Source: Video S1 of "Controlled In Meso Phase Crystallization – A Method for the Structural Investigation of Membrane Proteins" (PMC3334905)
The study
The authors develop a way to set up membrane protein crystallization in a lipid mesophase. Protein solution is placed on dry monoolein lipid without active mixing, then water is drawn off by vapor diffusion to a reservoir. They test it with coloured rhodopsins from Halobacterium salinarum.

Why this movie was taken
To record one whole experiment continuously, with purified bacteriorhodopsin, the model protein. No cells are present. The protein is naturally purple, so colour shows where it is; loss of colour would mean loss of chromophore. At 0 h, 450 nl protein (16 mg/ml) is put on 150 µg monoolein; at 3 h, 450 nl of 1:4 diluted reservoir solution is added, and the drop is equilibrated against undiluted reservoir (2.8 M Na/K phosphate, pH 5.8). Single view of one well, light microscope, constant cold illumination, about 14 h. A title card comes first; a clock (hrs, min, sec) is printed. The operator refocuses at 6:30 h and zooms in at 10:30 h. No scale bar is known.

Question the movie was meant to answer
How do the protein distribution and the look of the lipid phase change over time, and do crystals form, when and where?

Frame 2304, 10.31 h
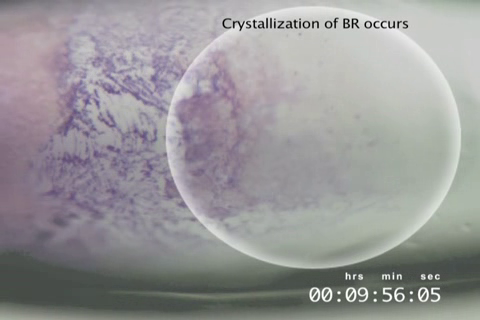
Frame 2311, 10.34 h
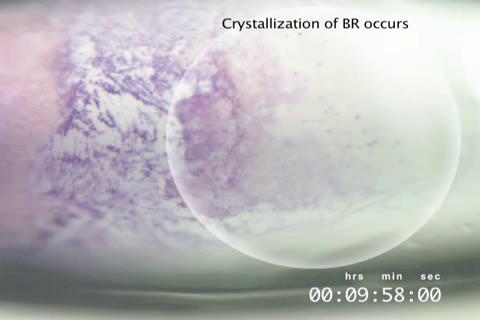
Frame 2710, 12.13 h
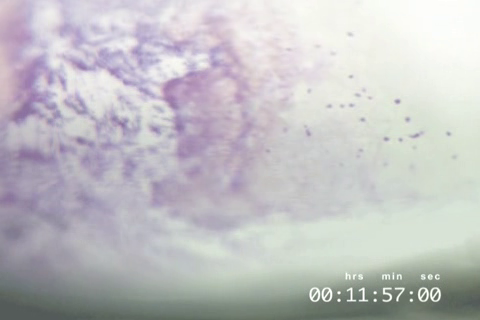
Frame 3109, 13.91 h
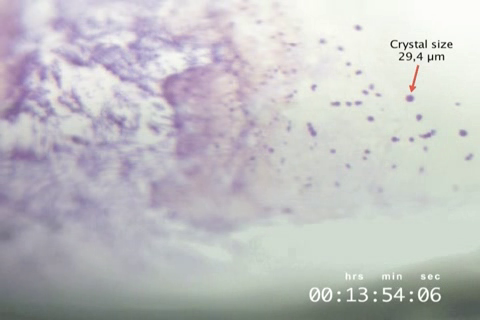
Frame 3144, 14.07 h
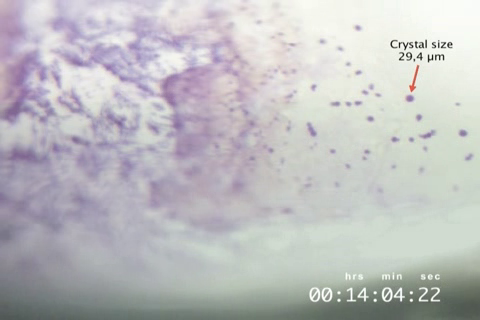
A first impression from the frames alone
The largest bacteriorhodopsin bodies form farthest from the protein supply, which suggests unplanned counter-diffusion across the lipid. Seen: compact bodies with the protein's colour appear in almost colourless lipid. The darkest lie well beyond the contact band, while smaller, crowded ones lie nearer it. Seen earlier (clock about 3 h 5 min): colourless liquid covered the far, protein-free side of the lipid when the phosphate was probably added. Inference: the lipid became a plug between a protein-rich pool and a protein-poor, salt-rich liquid. Protein diffusing in from one side and salt or water loss acting from the other would place the best balance of few nuclei and long growth deep in the lipid. The notes explain the size gradient only by local supersaturation. A thinner, faster-drying lipid rim is a rival explanation.

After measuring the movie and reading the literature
Darker protein crystals in the pale lipid
In one filmed well, 9 of the 10 most strongly coloured of 91 measured purple bodies lay in almost colourless lipid past the purple contact band, but no steady rise with distance was established, and the authors already report that crystals start where protein is lowest.

No salt map, focus stack or dispensing-side control exists, so the proposed cause, counter-diffusion, cannot be tested here. What can be tested is where the bodies are, how dark they are and when they rise, in one well.

Bacteriorhodopsin is its own dye, and the authors label one body as a 29.4 µm crystal. Of 91 measured bodies, 9 of the 10 with most absorbance and all 20 of the darkest lie in the clear lipid, which holds 51 of the 91; 6 of the 10 lie in the outer part, which holds 16. Bodies at the band are fainter and more crowded. Synthetic spots were recovered nearly equally in both zones, so background does not create the difference.

Several measurements speak against a larger claim. Fitted width does not change with position. Among 55 isolated round bodies the darkness step holds, but the absorbance step does not reach significance (p=0.14). Within the clear lipid there is no significant trend with image position. Measured from the curved band, a weak trend beyond 40 px is marginal (p=0.06-0.10). Thus a step is seen; a steady size gradient is not established.

Timing needs care. Contrast roughly doubles for all bodies over frames 2820-2880, probably a refocus missing from the legend; before it the step is small. Scaled to themselves, bodies rose within minutes of one another. No front is resolved in the clear lipid (n=23, p=0.27). Over all 27 timed bodies, outer ones rose slightly earlier, the direction counter-diffusion predicts, but only four near-band bodies were usable.

At 3 h liquid reached the far side, but a colourless region also opened on the protein side before colour returned. Both sides were probably wetted; an air gap is not excluded. In a hanging drop (Fig. S4) crystals again lie in the pale periphery, the biggest by eye near the colour boundary. A halorhodopsin drop shows the reverse (Fig. S1), so I claim nothing beyond bacteriorhodopsin in this setup.

The paper already says that crystals first appear where protein is lowest, that growth is probably fed from rich regions, and that fast crystals form near the water/lipid boundary. What is left is a count and a darkness step. Local supersaturation is the simplest account, with cause inferred. Salt dispensed on known sides with a focus stack would decide.

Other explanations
The rivals overlap, so these do not sum to one. (1) One-sided counter-diffusion through a lipid plug, about 8%. For: liquid covered the far side at 3 h (texture 2.06 to 0.96, frames 907-931); a marginal distance trend remains. Against: a colourless region also opened in the protein side (pink 20.8 to 11.4, then 35.5 on return), so both sides were probably wetted, unless it was an air gap; no front is resolved in the clear lipid (rho -0.24, p=0.27, n=23). Over all 27 timed bodies the far ones rose slightly earlier (rho -0.44, p=0.02), the direction a salt front would give, but by only about 4 min between bin medians and with 4 near-band bodies. (2) Growth at the water/lipid boundary fed by overlying liquid, the paper's suggestion, about 35%, compatible with the main account. (3) Thinner, faster-drying rim, about 10%: rough registration puts the bodies inside the original lipid footprint, short of its far edge. Thickness was not measured. (4) Focus depth, overlap with band texture or other imaging effects, about 20%: background loss is too small and gain is even in x, but depth is untested and the isolated-body result is against a robust absorbance difference.

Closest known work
Nearest: PMC3334905 (opened): same place, low-protein nucleation, supply from rich regions. Left as new: only a count and darkness step in one well, and an apparent refocus not listed. PMC3366972 (opened, passages): capillary counter-diffusion, crystallization later farther from the entrance; no such front is resolved here. PMC11460377 (opened, passages): deliberate counter-diffusion gives larger, sparser crystals; not in mesophase. PMC4304740 (opened, keyword passages only): in meso review, nothing on spatial size gradients in those passages. PMC3627410 (search listing only): banded patterns in gel counter-diffusion; a lead.

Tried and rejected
Threshold area: merges bodies near the band; rho 0.20, p=0.11. Threshold onset time: biased by contrast, overlay and refocus; x against onset rho 0.11, p=0.31; onset/contrast rho -0.69 at x>300 is partly circular. Replaced by amplitude-normalised half-rise, usable for 27 bodies. Bodies with A>25 showed absorbance rising with x (rho 0.45, n=50), but restricted to x>300 this falls to rho 0.16, p=0.38, n=31. Top six at x>300 not significantly farther out (p=0.09). Distance to the band was tested at three colour thresholds. Fig. S4 sizes were judged by eye only. Five searches cover titles and abstracts only.

